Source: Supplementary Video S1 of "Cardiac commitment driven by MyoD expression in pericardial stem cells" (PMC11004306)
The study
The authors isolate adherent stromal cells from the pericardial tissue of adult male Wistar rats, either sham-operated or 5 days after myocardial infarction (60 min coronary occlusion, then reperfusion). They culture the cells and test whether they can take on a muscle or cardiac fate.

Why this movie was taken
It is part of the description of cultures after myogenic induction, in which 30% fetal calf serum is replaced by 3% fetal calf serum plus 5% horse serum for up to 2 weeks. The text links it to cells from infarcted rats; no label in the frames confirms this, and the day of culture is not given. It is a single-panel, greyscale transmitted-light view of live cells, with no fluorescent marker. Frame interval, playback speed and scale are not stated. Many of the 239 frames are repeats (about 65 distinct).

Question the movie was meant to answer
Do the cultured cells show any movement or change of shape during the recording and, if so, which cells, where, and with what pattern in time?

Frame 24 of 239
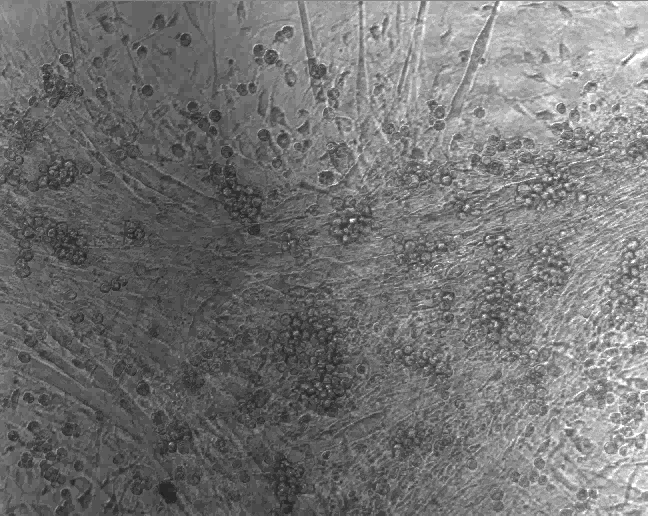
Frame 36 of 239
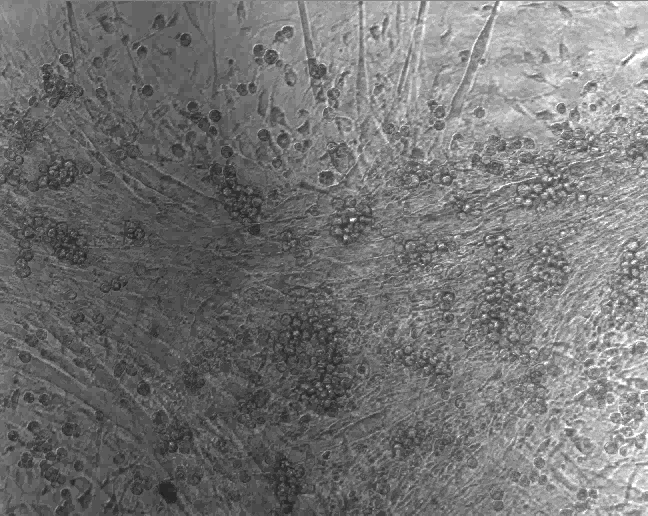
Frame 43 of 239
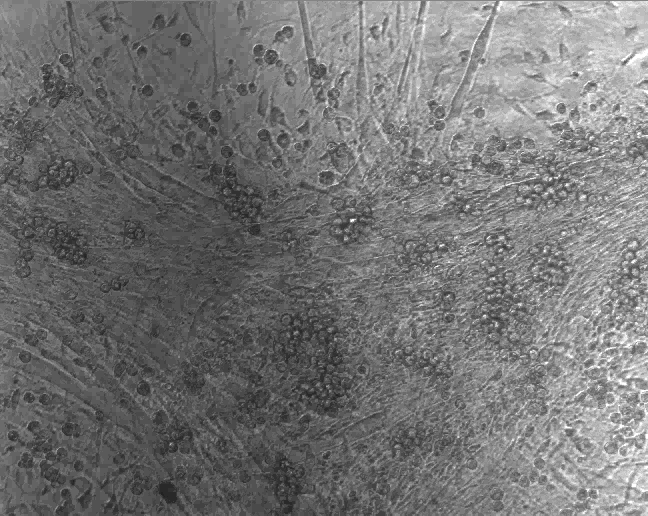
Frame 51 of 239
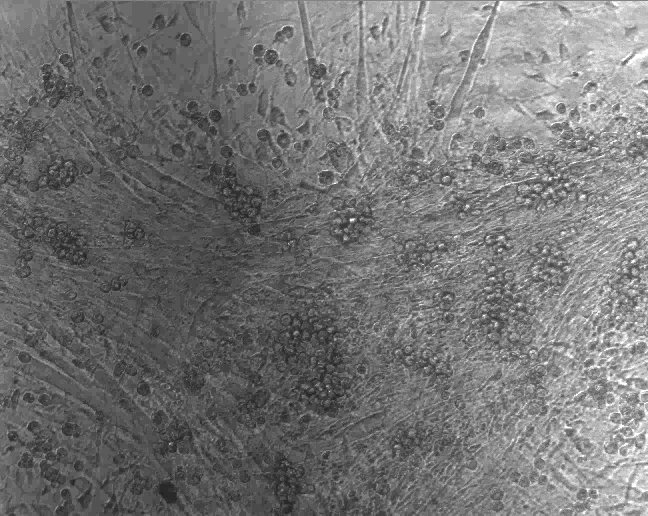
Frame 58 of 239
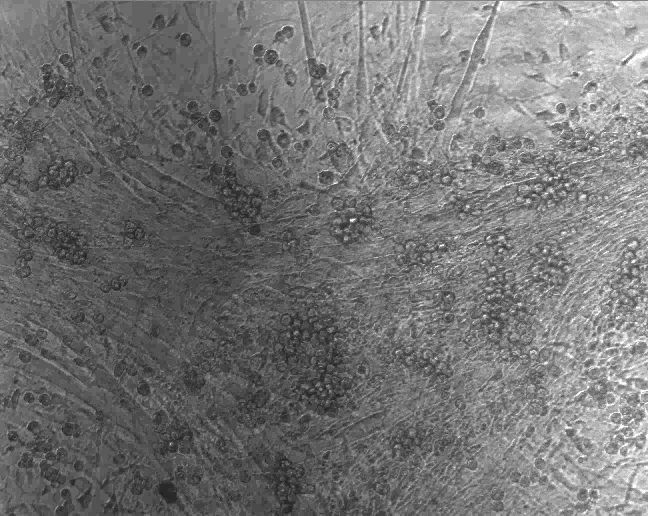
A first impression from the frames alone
Far bundle joins almost every second strap beat: a possible 2:1 relation, not loosely independent pacemakers. Seen, using the noted times: straps contract at 24, 36, 51, 62, 78, 104, 115, 130, 142, 157, 168, 184, 195, 207, 222 and 234. Numbered on a cycle of about 13 frames, with an empty slot near 90, the far bundle converges with straps at 36, 62, 115, 142, 195 and 222. That is six of the seven caught beats in one alternate series and none of the nine in the other. It also fires alone at 89, inside the empty slot of the same series. The exception is 168, where it is silent and fires late at 176, then is back in step at 195. Known: 2:1 conduction block, a long refractory period or subharmonic entrainment can give such patterns. Inference: the two groups are coupled more tightly than the notes concluded. Main caveat: new pictures come every three or four frames, so alternate beats are mostly sampled at different twitch phases, and a fixed delay could mimic 2:1. The last beats weaken that caveat, because 207 is sampled early in its slot without the far bundle and 222 late with it.

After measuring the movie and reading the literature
Distant muscle bundle seems to skip alternate beats
In one patch of cultured heart-lining cells, a distant bundle is seen to twitch on about every second beat of a thick strap of cells, but the movie has too few pictures per beat to tell real two-to-one coupling from two separate rhythms or from missed beats.

This is one field in one movie, with nine visible beats of the far bundle, so the coupling claim cannot be settled here, and the surrogate tests I could run did not support it (p = 0.06 to 0.81).

What is seen is solid. The file holds only 63 real pictures, about one per 3.8 frames. By optical flow, checked against plain image differences, the thick strap at lower left twitches at all 16 frames the reader listed, by up to 1.5 pixels, while still areas move less than 0.01. The far bundle at lower right twitches at 5, 36, 62, 89, 115, 142, 176, 195 and 222, and barely moves at the other ten strap beats. Each group moves without the other, so neither is simply dragged. Seven of nine far beats fall on one alternate series of strap beats; 5 and 176 fall near mid-cycle.

Whether this is coupling is another matter. Each twitch fills about one picture, and two strap periods are almost seven pictures, so missed beats can imitate a ratio. The far trace fits nearly equally well at 27, 13.2, 8.8, 6.7 and 5.3 frames. One-to-one with a fixed delay is disfavoured when both sites must share one period, but with slightly different periods and very regular beats it gives the pattern in up to 39% of simulations, falling to 1-3% when beats are less regular. The reader's argument from frames 207 and 222 is weaker than stated, because frame 203 holds a faint far-bundle movement.

The strongest rival is two separate pacemakers with a ratio near two. Such rhythms give the pattern in 17-23% of simulations, or 40-58% if already near 27 frames, against 83-100% for true two-to-one. Yet a tight two-to-one lock would almost never leave stray beats like those at 5 and 176; only loose locking does. In favour of coupling, the bundle rejoins its old series after the late beat at 176, but that is a single event.

All five figures of the paper were opened. The searched text reports only that some clusters developed rhythmic contraction, and the electrical data are pooled. The nearest paper I opened shows cardiomyocyte groups joined by fibroblasts losing and regaining synchrony (PMC3123623), and two-to-one responses are textbook heart behaviour. What would be new is the alternate-beat relation in a stromal-cell culture, if real. I put separate or weakly coupled rhythms at 0.47, two-to-one at 0.30, hidden one-to-one at 0.12 and a faster undersampled rhythm at 0.11. A minute at 50 or more pictures per second would decide.

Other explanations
1) 1:1 with a fixed delay, hidden by the camera grid. For: five of eight far intervals are exactly 7 pictures and two strap periods are 6.9 pictures; with its period free up to 13.3, 1:1 fits the far trace as well as 2:1 (R2 0.515 v 0.512); with period 13.1-13.3 and very low jitter (0.3 frames), simulated 1:1 gives the strict pattern in 39% and the one-sided series in 24%. Against: the strap fits 13.13-13.15, and with one shared period 2:1 is better by 13 units of -2lnL (137.4 v 150.4, a check, rigid clocks assumed); at the strap's fitted period 1:1 gives the strict pattern in 1-14%, and at jitter of 1.5 frames or more in 1-3% for any period tried. 0.12.
2) Faster far rhythm, undersampled. For: far trace fits equally at 27.0, 13.24, 8.84, 6.67 and 5.34 frames (R2 0.49-0.52, shuffle maximum 0.42); faint far-like movements at 43, 96 and 203, and the edge strip at 188. Against: 6.6- or 8.8-frame rhythms give the strict pattern in 11-15% only at 0.3 frames of jitter and under 1% above that. 0.11. The strap has its own alias at 5.36 frames (R2 0.76 v 0.78), so its rate is not certain either.
3) Real 2:1 relation (block, long refractory time or subharmonic entrainment): evidence in best_explanation. The three mechanisms cannot be told apart here. 0.30.
4) Passive pulling or camera movement. Against: far movement without strap at 5, 89 and 176 (3 of 9), strap without far at 10 of 16, in separate motion maps. Below 0.02.

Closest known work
Nearest: PMC3123623 (opened, abstract to Methods): two cardiomyocyte networks joined by fibroblasts synchronise, and sometimes lose and regain synchrony. Same: separate beating groups with imperfect locking. Differs: embryonic mouse cardiomyocytes on a chip; no 2:1 relation in the parts read. Left as new, if real: an alternate-beat relation in a culture from pericardial stromal cells.
PMC5797104 (opened, passages): theory of mechanically driven cardiomyocytes with spontaneous, entrained and 'bursting' regimes. Same: partial entrainment. Differs: theory, no claim on this tissue.
PMC7810870 (opened, passages): adipose stromal cells become beating cells, synchronised within a cluster. Differs: no alternate-beat relation in the passages read.
PMC8178324, PMC12900431, PMC5644204 (search listing only, not opened): cluster synchrony, phase resetting, arrhythmia in mixed cultures. 2:1 block and subharmonic entrainment are long known in heart tissue (general knowledge).

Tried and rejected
Drift and file artefacts: still areas do not move; 101 and 201 removed. Passive drag: rejected by separate motion maps. Reader's key argument from 207 v 222: weak, because frame 203, the picture before 207, carries a faint far-bundle movement (0.18, template correlation 0.69), so a beat between 203 and 207 is not excluded. My own first statement that 1:1 yields the pattern in 1-11% of runs was too strong: with a slightly wider period range it reaches 24-39% at low jitter, so 1:1 was raised from 0.05 to 0.12 and is not excluded. Other regions: the upper thin strap fits best near 7.1 or 8.2 frames and the ring region has no period beyond shuffle, so not all tissue shares one clock. Positive control: the period search finds 13.13 for the mid-right tissue and the strap separately (R2 0.75, 0.78).

